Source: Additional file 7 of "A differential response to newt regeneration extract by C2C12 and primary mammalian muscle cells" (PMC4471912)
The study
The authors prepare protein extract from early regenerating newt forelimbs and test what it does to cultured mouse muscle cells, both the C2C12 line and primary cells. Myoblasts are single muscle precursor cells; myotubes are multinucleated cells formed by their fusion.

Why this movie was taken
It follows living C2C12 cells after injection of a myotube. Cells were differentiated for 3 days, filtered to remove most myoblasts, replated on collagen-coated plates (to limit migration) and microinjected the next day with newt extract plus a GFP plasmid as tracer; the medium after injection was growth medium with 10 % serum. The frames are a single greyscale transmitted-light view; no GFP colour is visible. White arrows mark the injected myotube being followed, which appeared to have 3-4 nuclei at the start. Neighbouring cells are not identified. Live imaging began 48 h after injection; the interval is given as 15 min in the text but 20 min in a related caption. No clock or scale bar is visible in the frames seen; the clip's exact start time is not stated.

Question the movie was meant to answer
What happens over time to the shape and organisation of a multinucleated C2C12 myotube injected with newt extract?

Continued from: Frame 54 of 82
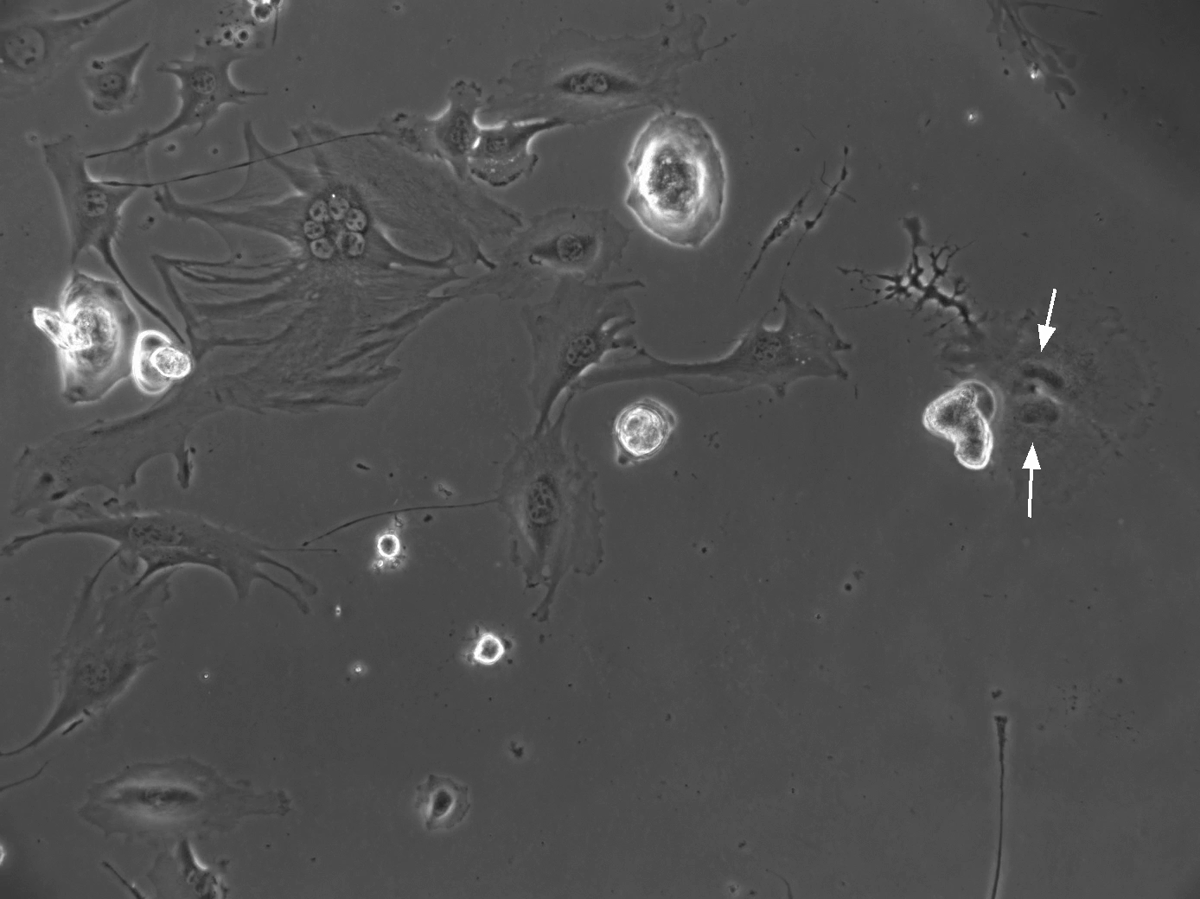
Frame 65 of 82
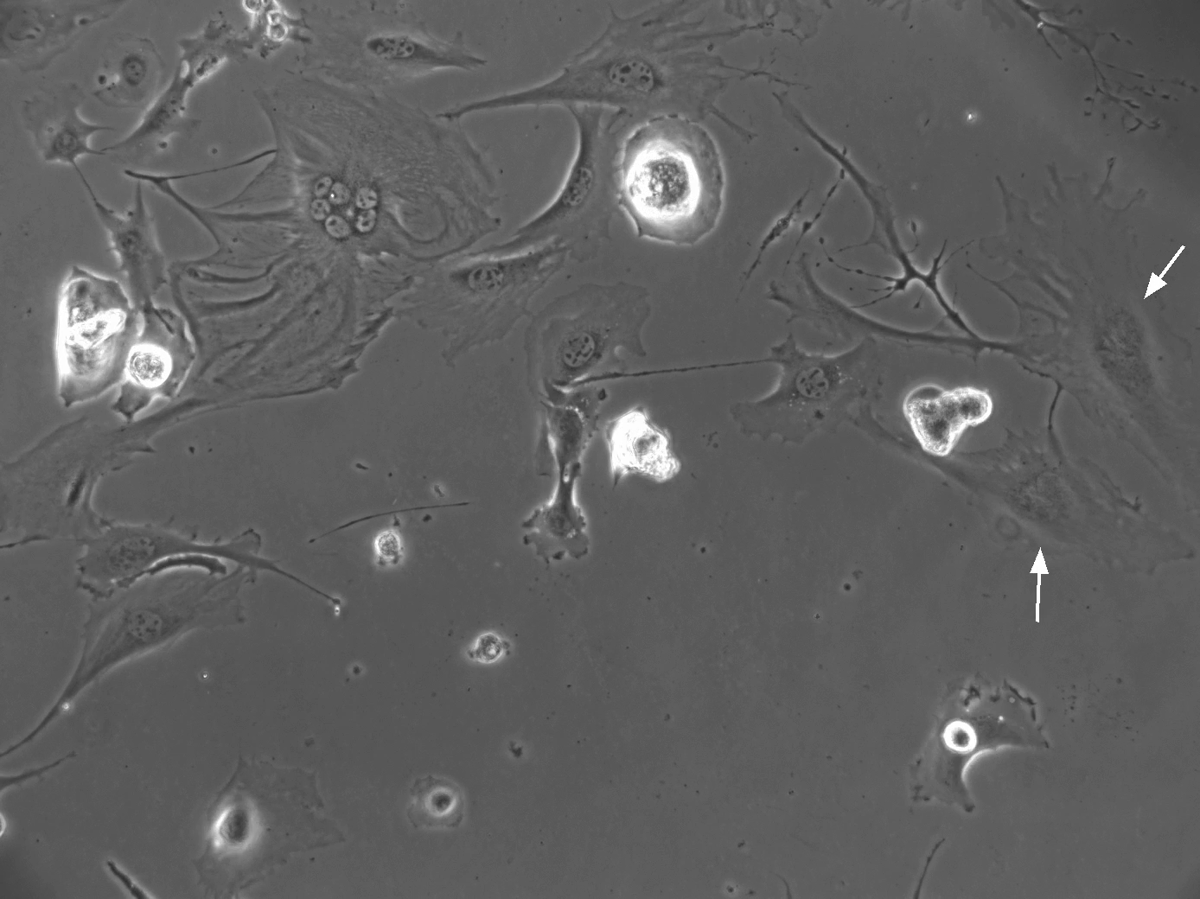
The injected myotube has resolved into two nucleated territories, as expected if it divided. The dense regions move apart from frame 56, and by frame 65 each lies in its own lamella. The upper part reoccupies the old branched arm, refilling its trunk and sending a lamella past its tip, and extends a second broad process that reaches the neighbour's daughter without visible fusion. The lower part crawls the other way with its own tail. A wedge of bare collagen opens between them, crossed by a thin strand that could be an uncut cytoplasmic bridge or a retraction fibre. Their margins still abut farther out, so complete severing is unproven.

Each part contains one broad, granular nuclear region, larger than neighbouring nuclei, and none of the four original outlines reappears. This fits each part having rebuilt a single enlarged nucleus from chromosomes pooled in mitosis, as the earlier binucleate cell's daughters did. Partitioned clusters now look less likely. Nothing here isolates the extract's role.

Meanwhile, a daughter of the binucleate spindle cell rounds, furrows and respreads as two cells. Progeny of a multinucleate division can therefore cycle again. The large unmarked myotube keeps its rosette.

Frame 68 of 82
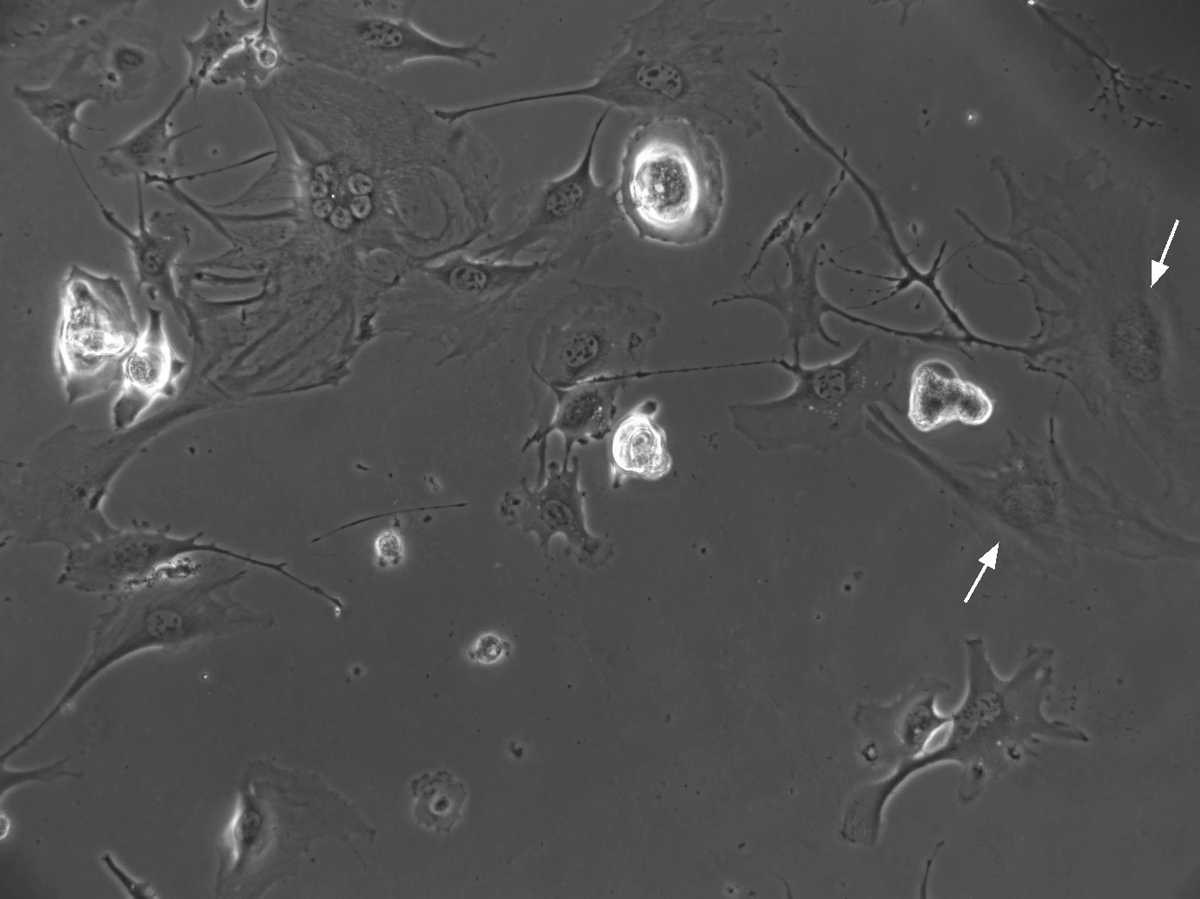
The two parts of the injected myotube now act as separate cells, each remodelling its own lamella and tail. The upper part withdraws its rear margin into concave arcs between spiky anchors. The lower part pulls its trailing end into a stout, ridged process, probably actin bundles under tension. The strand across the wedge thins and partly fades, consistent with a bridge or retraction fibre giving way, though final severing is unproven because the margins farther out remain close. Each part still holds one broad, granular nuclear region.

The second process of the upper part gathers its bulk into a star-shaped body at the far end, leaving only a thin link. It grew out of the upper part's own sheet and shows no nucleus, so it is probably an anucleate piece being shed as the cell's rear retracts, rather than another cell. The reoccupied branched arm stays thick and connected.

The daughters of the second-generation division from the spindle cell separate to thin strands. Below, a ring-topped cell flattens into two nucleated bodies flanking a bright cleft, probably recent daughters.

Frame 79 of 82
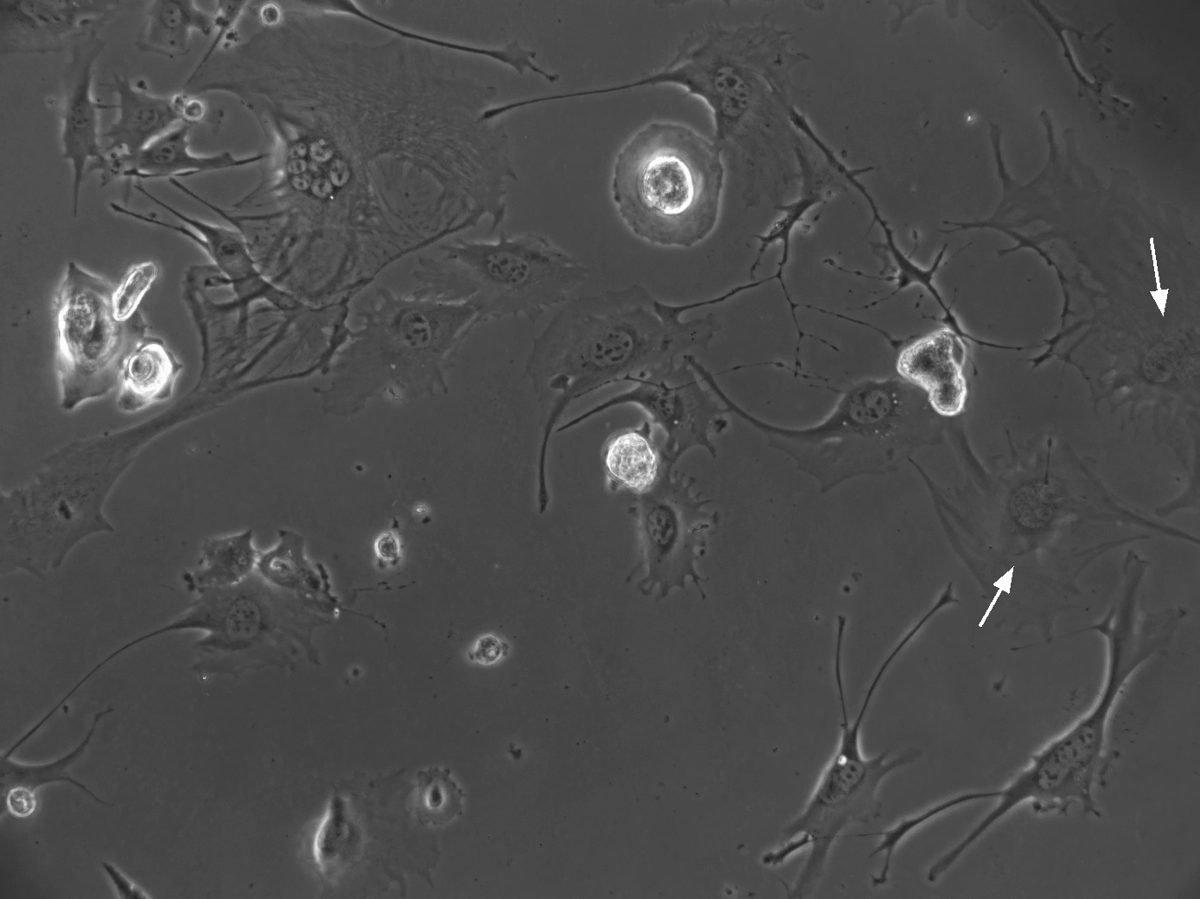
The two parts of the injected myotube hold their separation for the whole interval, so the split is unlikely to be a brief change of shape. The upper part draws its nuclear region away and pulls its facing margin into short spikes, probably adhesion sites on a retracting edge. The lower part flattens into a many-pointed sheet. Nuclear envelopes become readable again: the lower part shows one oval, granular nucleus, and at frame 76 the upper part shows one long nucleus with many dark nucleoli. Each covers roughly twice the average area of the original four, which fits pooled chromosomes rather than clusters. Bare collagen now separates their facing edges, although a link beyond the field's edge cannot be excluded. The star-shaped piece loses its thicker link and thins into beaded threads without showing a nucleus.

The paired cells below elongate and move apart, supporting recent division. The binucleate spindle cell's other daughter rounds by frame 70 and yields two flat, nucleated cells by frame 79, so both its daughters have now divided again; its recovery is unusually slow and unequal.

A small cell crawls across the large unmarked myotube without visible fusion, while that myotube keeps its rosette: multinucleation remains stable there despite the same medium and motile neighbours.

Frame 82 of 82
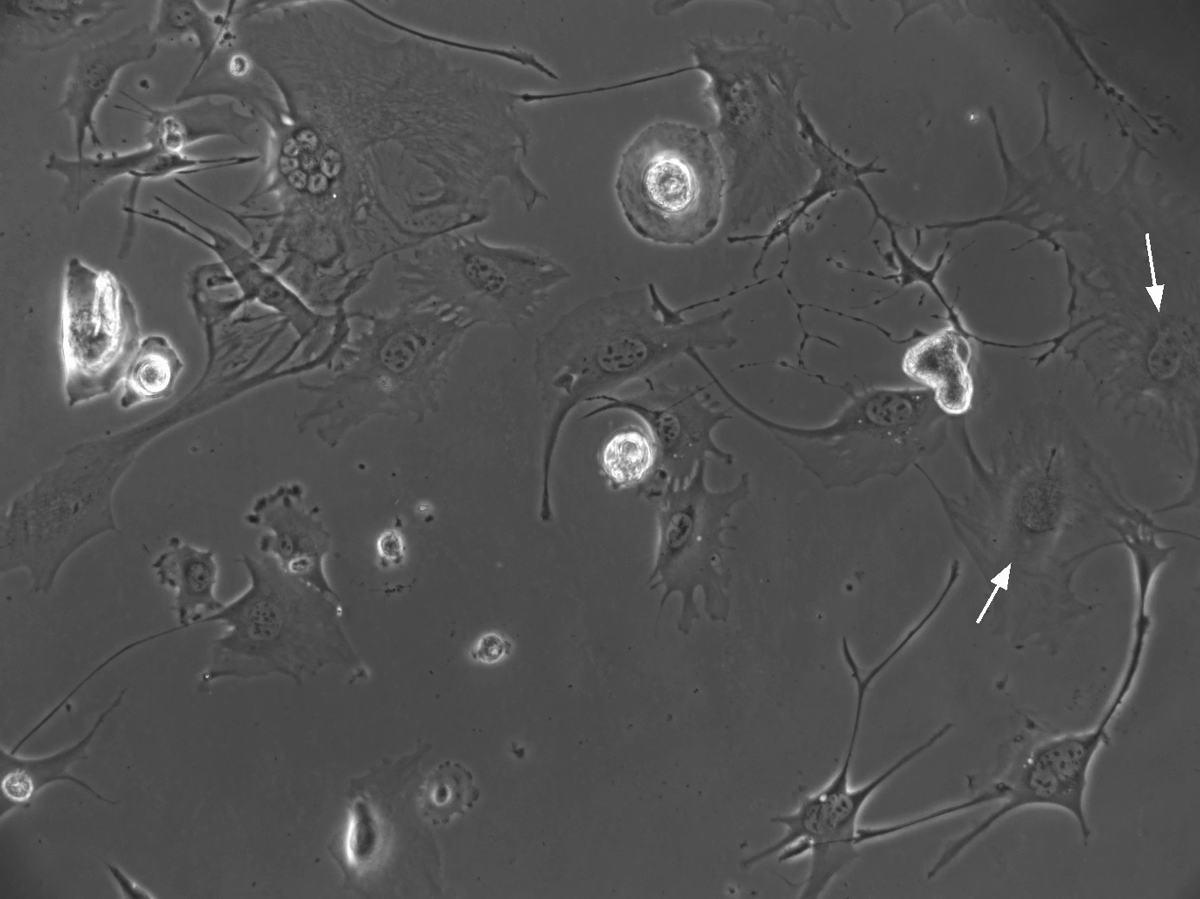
The split of the injected myotube holds to the end: each part keeps its own nucleus and spread sheet, and neither rejoins the other across the bare collagen. The upper part's nucleus shows a smooth oval edge with several dark nucleoli, partly lost at the field's edge, and the lower part's is one broad, granular oval. One large nucleus each is now the better reading, as a shared mitosis would produce; in other fused cells, nuclei can pool their chromosomes at division and give mononucleate daughters (PMC7084716). The movie therefore shows a four-nucleus syncytium losing its nuclear outlines, contracting, respreading around two dark bars and separating into two viable, nucleated parts. It shows neither later proliferation of those parts nor, without a control-injected myotube, that the extract was the cause.

Contacts keep forming around them. A spindle-shaped neighbour contracts its body while its long process thins and plants a spiky tip against the lower part's tail, and its opposite process reaches another cell, with no visible fusion. The small cell keeps sliding over the large unmarked myotube, whose nuclear rosette and shared cytoplasm persist, so multinucleation is not generally lost in this medium.

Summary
A myotube is a syncytium, with several nuclei sharing cytoplasm and cytoskeleton, normally in postmitotic arrest. The injected cell kept four clustered nuclei through frame 49, migrating and stretching as one unit while unmarked neighbours, some mononucleate and some multinucleate, rounded, divided and respread around it. At frame 50, about 12–16 h into the clip at the stated 15 or 20 min intervals, its sheet collapsed and all four nuclear outlines disappeared together. At frames 53–54 (13–18 h) two dark, chromatin-like bars faced each other across a bright cleft while the cell respread. By frame 65 (16–21 h) each half occupied its own lamella; by frame 79 (19.5–26 h) bare collagen lay between their facing edges. Both stayed spread to frame 82 (20–27 h), each with one nucleus roughly twice the average area of the original four. This fits one shared mitosis and cleavage of a four-nucleus cell. A large unmarked myotube with about seven or eight nuclei stayed whole, so multinucleation was not generally lost in this medium.

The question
The movie answers the question about shape and organisation largely, but not its cause. The injected myotube stays syncytial while migrating (frames 1–49), contracts and loses its nuclear outlines (50–52), respreads around a cleft between paired dark bars (53–54) and separates into two nucleated parts that move apart (56–82). The route is better described as division than as fragmentation between intact nuclei. Complete severing is likely but unproven, because a link beyond the field cannot be excluded. The four nuclei are probably replaced by one large nucleus per part. Neither part divides again before the end. Unmarked multinucleate cells in the same field divide in the same way, so the event cannot be credited to the extract without buffer-injected controls.

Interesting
1. The split is probably a shared mitosis: outlines lost at frame 50, paired bars by 53–54, one enlarged nucleus per part. Confidence is moderate, because DNA is unlabelled and the cell never became a sphere. In the paper's primary-myotube movie, by contrast, nuclei remain outlined while the marked groups move apart (frames 20–40 of that movie), so the two movies may show different processes. Caspase-dependent fragmentation of C2C12 myotubes into mononucleate cells is also known, with cell-cycle re-entry only afterwards (PMC4765497); this cell shows the opposite order. H2B-fluorescent imaging, EdU before the split and DNA-content measurement would decide.

2. Unmarked multinucleate cells divided too: three with two clear nuclei (frames 2–7, 20–25 and 36–41), another binucleate one (44–48), and one with five or six nuclei that lost its outlines at frame 38, rounded and became two cells (38–45). Confidence is high for the divisions and nuclear counts, but unmarked does not prove uninjected. Serum may be enough to push small or young syncytia into mitosis. Buffer-plus-GFP-injected and uninjected myotubes, matched for nuclear number, would test this.

3. Both daughters of the binucleate spindle cell divided again (frames 61–64 and 70–79), about 9–16 h after the first division, so progeny of a multinucleate division can cycle. They had one large nucleus each and are probably polyploid. In other fused cells such divisions can also missegregate chromosomes (PMC7084716). Proliferating mononucleate cells therefore need not have regained a normal genome; karyotyping of traced progeny would show this.

4. The large unmarked myotube kept its rosette throughout, perhaps because it was more fully differentiated. Stability is clear, the explanation speculative. Myosin heavy chain, myogenin, p21 and phospho-Rb staining after tracking would help.

